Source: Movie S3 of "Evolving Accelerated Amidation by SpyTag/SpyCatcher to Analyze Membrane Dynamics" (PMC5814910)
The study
The authors use phage display to develop a peptide tag (SpyTag002) and protein partner (SpyCatcher002) that form a spontaneous covalent bond, then use the pair to label an outer-membrane protein on living bacteria.

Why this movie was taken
Live E. coli express an intimin-SpyCatcher002 fusion displayed on the outer membrane. It was pulse-labelled from outside with SpyTag002-mClover, a green fluorescent protein, so the signal reports the labelled intimin fusion. Cells were treated with cephalexin for 90 min; this drug blocks cell division by inhibiting peptidoglycan fusion at the division septum. Single panel, green fluorescence channel shown in grayscale, at 37 °C. The printed clock runs from 00:00 to 00:45 (45 min) over 10 frames, so about 5 min apart if evenly spaced. Scale bar 2 µm.

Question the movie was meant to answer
How is the labelled outer-membrane protein distributed over the cell surface, and does this change over time when division is blocked?

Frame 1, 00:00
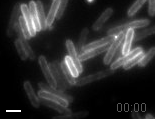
Each *E. coli* cell carries intimin-SpyCatcher002 in its outer membrane, where intimin's β-barrel anchors the fusion and displays SpyCatcher002 outside. SpyTag002-mClover has bonded to it covalently through an isopeptide link. Because the label came as a pulse from outside, mClover marks the protein already on the surface; fusion inserted later stays dark. From other work, outer-membrane β-barrel proteins hardly diffuse, and new ones are inserted preferentially where fresh peptidoglycan is made at division sites, so old protein is displaced toward largely inert poles (PMC9242858). With septa blocked by cephalexin, the movie can therefore test whether old intimin stays spread out, is diluted along the sidewall or still gathers at the poles.

At the start, mClover traces the rim of the rods, along the sidewalls and around the poles with a dimmer interior, as expected for a surface label. No consistent polar caps or unlabelled midcell bands stand out, whereas the three untreated cells of the companion movie already have poles about 1.2–1.8 times brighter than midcell. Neighbouring cells differ severalfold in brightness. The bright-field companion shows several dim rods as sharply as bright ones, so unequal labelling, probably from unequal intimin expression, matters more than focus. One intense spot among the rods could be clustered protein or shed membrane. Measured rods are about 3.1–5.5 µm long without clear constrictions, against roughly 2–3 µm in untreated cells. They are longer than normal but not long filaments, as a division block in slowly growing cells would produce.

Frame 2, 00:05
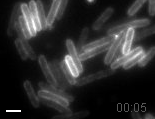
The cells have hardly elongated in these five minutes, and the labelled intimin keeps its arrangement. Measured rods gain only about 0–3% in length, whereas *E. coli* growing fast at 37 °C, doubling in 20–30 min, would add roughly 12–19%, or about 0.4 µm or more to a 3 µm cell. These cells are therefore probably growing slowly or still adjusting to the imaging conditions, so little dark new membrane would yet be expected to dilute the label.

mClover still follows sidewalls and poles, with no dark midcell zone or polar cap, and bright cells stay bright beside dim ones, as expected for a covalent label that does not pass between cells. The intense spot persists and shifts by only about 0.1 µm, alongside a small shift of the adjacent rod, so it is probably attached there rather than drifting free. A faint spot on a sidewall of the paired rods lies where the pole of a short, dimly labelled cell meets it, so two overlapping membranes probably make it; a small intimin cluster is possible. No cell visibly constricts or divides, but five minutes is too short to demonstrate a division block.

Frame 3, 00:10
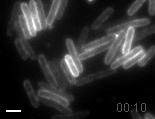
The labelled intimin stays where it was, and any elongation is still slight. The upright bright rod's free pole has advanced by about 0.1 µm while its other end holds still, roughly 3–4% of its length. The brightest rod gains less than 0.1 µm. Slow elongation could do this, but so could a small tilt or focus shift, so the low growth estimate stands. With so little new envelope, dark protein would hardly dilute the label yet, and mClover still follows sidewalls and poles without a midcell gap.

The faint sidewall spot keeps its place on the same rod, which makes a passing focus change less likely. It still coincides with the pole of the short dim cell, so a steady overlap of two labelled membranes explains it at least as well as a local intimin patch. The intense spot moves another 0.1 µm in the same direction as before, so it may be carried slowly by a neighbouring cell rather than fixed in place. The rod beside it shows its upper pole more clearly now, most likely through focus rather than newly arrived protein. No cell visibly constricts or divides; ten minutes of such slow growth says little about cephalexin.

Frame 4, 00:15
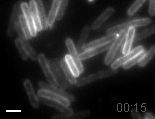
The intimin fusion remains spread along sidewalls and around poles, with no unlabelled zone opening at midcell. The upright bright rod and the brightest rod change length by no more than about 0.1 µm, within measurement error, so little unlabelled envelope has probably been added. The bright line between the paired rods beneath the upright cell persists and probably sums two touching labelled membranes rather than marking protein enriched at their contact.

The faint sidewall spot is a little softer but still stands out at the same place, beside the pole of the short dim cell. Its persistence fits a stable contact between two membranes, or immobile protein, and gives no sign that a cluster has dispersed. The neighbouring rod's upper pole blurs, probably through a small focus or tilt change. The intense spot moves about 0.1 µm onward in the same direction and stays beside the same rods, as material carried by a growing cell would. No constriction or division is visible, though at this growth rate that is still a weak test of cephalexin.

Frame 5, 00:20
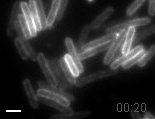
Several cells now appear to be elongating slowly, carrying their labelled poles outward. The dimmer rod beside the brightest one advances its free pole by about 0.1 µm, as do the upper pole of the isolated thin rod at the lower left and one pole of the curved rod next to it, while their other ends move less. The brightest rod itself gains less than 0.1 µm. Because the opposite ends hold roughly still, whole-field drift alone does not explain this, although tilt, refocusing or pushing by neighbours could contribute. The gain is only a few percent of cell length, still slower than fast growth at 37 °C.

The advancing poles keep their mClover outline, as expected if growth inserts envelope along the cylinder and moves old polar protein outward intact. Dark, newly inserted intimin would add little dilution over such small gains, and no unlabelled sidewall zone is visible. The intense spot stays beside the same rods and keeps its brightness as it shifts by less than 0.1 µm, so nothing suggests loss of labelled protein from it. No cell visibly constricts or divides, which cannot yet confirm a cephalexin block.

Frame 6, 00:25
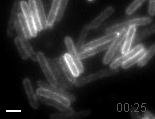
Most cells keep elongating slowly, and their poles move outward with the old intimin still around them. The brightest rod's upper pole, the free pole of the dimmer rod beside it and the upright rod's upper pole each advance by about 0.1–0.2 µm, of which slight field drift supplies roughly 0.05 µm. The curved rod appears to lengthen slightly at both ends, which drift cannot explain. Repeated outward steps now favour slow growth over a one-off focus change, although each is near measurement error.

The upright rod's label is uneven: one sidewall is bright along its lower half, then dims abruptly near midcell, while the opposite wall remains more continuous. Its lower half has been some 5–20% brighter since the start, so this is not a sudden gap made by new envelope. Poles of other cells crowd that half, so overlapping labelled membranes are likely, with unequal intimin density or tilt also possible. No constriction accompanies it: the two walls stay equally far apart.

The intense spot is still sharp and again moves about 0.1 µm in the same direction.

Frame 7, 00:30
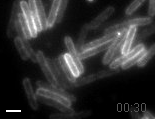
The cells go on elongating, carrying old intimin outward with their poles. The isolated thin rod at the lower left has extended its lower pole by just over 0.1 µm while its upper pole holds. The curved rod's right pole advances by roughly 0.15 µm and the upright rod's lower pole by less than 0.1 µm. Poles facing different directions move outward, which drift cannot explain, and the small steps keep adding up: measured rods have gained about 9% over the last 15 min against about 5% in the first 15, so growth has sped up, perhaps as the cells adjust to the imaging conditions.

The upright rod's two sidewalls look smoother at midcell, but its lower half remains about 10% brighter, so the unevenness has softened rather than gone. Old intimin that hardly diffuses could not refill a gap in five minutes; small changes of tilt or overlap are the simpler explanation. The paired rods' shared line likewise looks smoother.

mClover still covers sidewalls and poles, probably because dark insertion is modest and dispersed. The intense spot stays beside the same rods, moving on by about 0.1 µm. No rod clearly constricts or divides. In the companion movie of three untreated cells, which elongate no faster, one has separated its halves by now, so slow growth alone does not easily explain the absence here.

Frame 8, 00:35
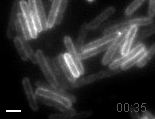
The cells keep elongating slowly, and old intimin travels outward with both poles. The thin rod and the curved rod at the lower left each extend at both ends, by roughly 0.1 µm per pole. The upright rod also lengthens slightly, and a bright rod in the upper-left cluster advances its free pole by about 0.1 µm. Some of this could be blur, since several outlines are softer, but outward movement at both ends of one cell is what growth along the cylinder between inert poles should produce.

mClover still follows both sidewalls and poles, with no midcell gap. New envelope is therefore probably inserted at many scattered sites, thinning the label too gently to see, rather than in one central zone. In other work, blocking septa with aztreonam likewise left outer-membrane protein insertion spread along the filaments except at their poles (PMC9242858).

The intense spot looks less compact, probably through focus, and shifts by about 0.1 µm in the same direction as before; shedding is not shown. No constriction or division is clear. Untreated cells growing at a similar pace do constrict in the companion movie, so a cephalexin block is now the likelier reading.

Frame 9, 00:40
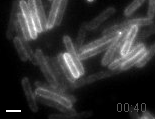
The cells continue their slow elongation, and old intimin still rides outward on the poles. The thin rod's lower pole and the curved rod's right pole each advance by roughly 0.1–0.15 µm, with smaller steps at their opposite ends. The rod at the upper right moves its free pole outward by 0.1–0.2 µm, and the dimmer rod beside the brightest one by less than 0.1 µm. These cells lie in different orientations and their poles advance in different directions, so growth fits better than drift, with some pushing between neighbours possible.

Most advancing poles keep their mClover outline without growing into bright caps, as expected if old polar protein is carried along rather than replaced. One pole beside the upper-left cluster has brightened, but it presses against a neighbouring cell there, so summed membranes are a likelier cause than enrichment. The upright rod's lower half stands out more strongly along one wall, by about a quarter. Because this contrast has built up gradually as other cells' poles crowd around that rod, overlap explains it better than passing focus; a lasting difference in intimin density is possible.

The intense spot is compact again as it moves on, so its blurring at 00:35 was probably defocus. No rod clearly constricts or divides.

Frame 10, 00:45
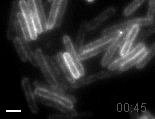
Old intimin stays spread over the cells through this last interval while they elongate slightly. The curved rod's right pole advances by about 0.15 µm, its left end shifts slightly the other way, and the upright rod seems to lengthen a little.

The upright rod's two halves look offset and the lower one brighter, but its labelled walls are no closer together at midcell than at the start. Bright-field images of the same cell show no waist, while neighbouring cells' poles abut and overlap it near midcell. Overlap therefore explains the offset better than a stalled septum.

The outlines dim together by roughly 8–15% in this single interval, in nearly every measured rod. Dilution should follow the 3–5% gain in length, so lighting, focus or display scaling must cause most of this drop. The walls look more beaded, most clearly on the curved rod. Its bright stretches have kept roughly the same relative positions as the cell lengthened, which fits patches of immobile old intimin, although image noise also rises and neighbours overlap. Patches around treated cells after 45 min are also what a review reports for this study (PMC6539128).

Over 45 minutes no consistent polar caps or clear unlabelled band formed, consistent with scattered insertion. No cell visibly constricts or divides, whereas two of three untreated cells growing about as slowly do so within the same time, which supports a cephalexin block.

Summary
E. coli* displays intimin-SpyCatcher002 through intimin's outer-membrane β-barrel, and SpyTag002-mClover bonds to it covalently. The pulse marks protein already exposed, so fusion inserted later stays dark. The companion bright-field movie of cephalexin-treated cells shows these same rods, so the treatment is settled. From 00:00, mClover follows sidewalls and poles around a dimmer interior, and brightness differs severalfold between cells.

Single five-minute steps barely exceed measurement error, but together they show steady growth. The brightest rod lengthens from about 3.1 to 3.8 µm, the upright rod from 3.7 to 4.7 µm and the curved rod from 4.4 to 5.6 µm. These gains of roughly 23–28% suggest doubling in about 2–2.5 h, slow for 37 °C. Elongation is slower at first, about 5% in the first 15 min against 9–10% in each later 15 min. Poles advance in different directions, still outlined by old intimin. The abrupt dimming at 00:45 affects nearly every measured rod at once, so it cannot be read as dilution. No rod constricts or separates into daughters, in fluorescence or bright field.

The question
Largely answered for this field. Labelled intimin covers sidewalls and poles at 00:00 and keeps that broad distribution to 00:45. Along the brightest, curved and upright rods, midcell stays within about 5% of the flanking sidewall, and poles stay between about 0.9 and 1.25 times midcell. A single central growth zone should have opened a dark band of about 0.7–1.2 µm, which would be resolvable. In the untreated movie, poles are about 1.2–1.8 times brighter than midcell, and a dimmer midcell zone deepens in the cell that divides. Insertion in treated cells is therefore probably scattered along the cylinder, as in septum-blocked aztreonam filaments (PMC9242858). A review of this study reports that polar migration was prevented and that label lay in patches after 45 min (PMC6539128). Here the curved rod's wall is patchy throughout and keeps its pattern as it stretches, which fits immobile protein, though late beading is partly noise. A division block is well supported: two of three untreated cells constrict or divide within 45 min while growing about as slowly. Only three untreated cells are shown, and one was near division from the start.

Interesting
First, the intense spot beside the long paired rods travels about 0.9 µm in one sustained direction, by 0.07–0.14 µm per interval, which wobble alone does not explain. It could be clustered intimin or membrane material carried by an advancing pole. I am sure it moves, but unsure what it is; tracking it with a membrane dye would test this.

Second, the upright rod's lower half is brighter throughout, and along one wall the difference grows from about 5% to 24%. Its width at midcell does not change and bright field shows no waist, so a stalled septum is unlikely. Overlap with crowding neighbours is my best guess, with unequal intimin density possible; z-stacks with a membrane dye would separate these.

Third, neighbouring cells keep large brightness differences, although bright field shows dim rods as sharply as bright ones. Differences in intimin expression or export are probable, and unequal label access is possible. I am fairly sure of the variation, less of its cause. A cytoplasmic expression reporter combined with saturating SpyTag002 labelling would separate expression from surface display.

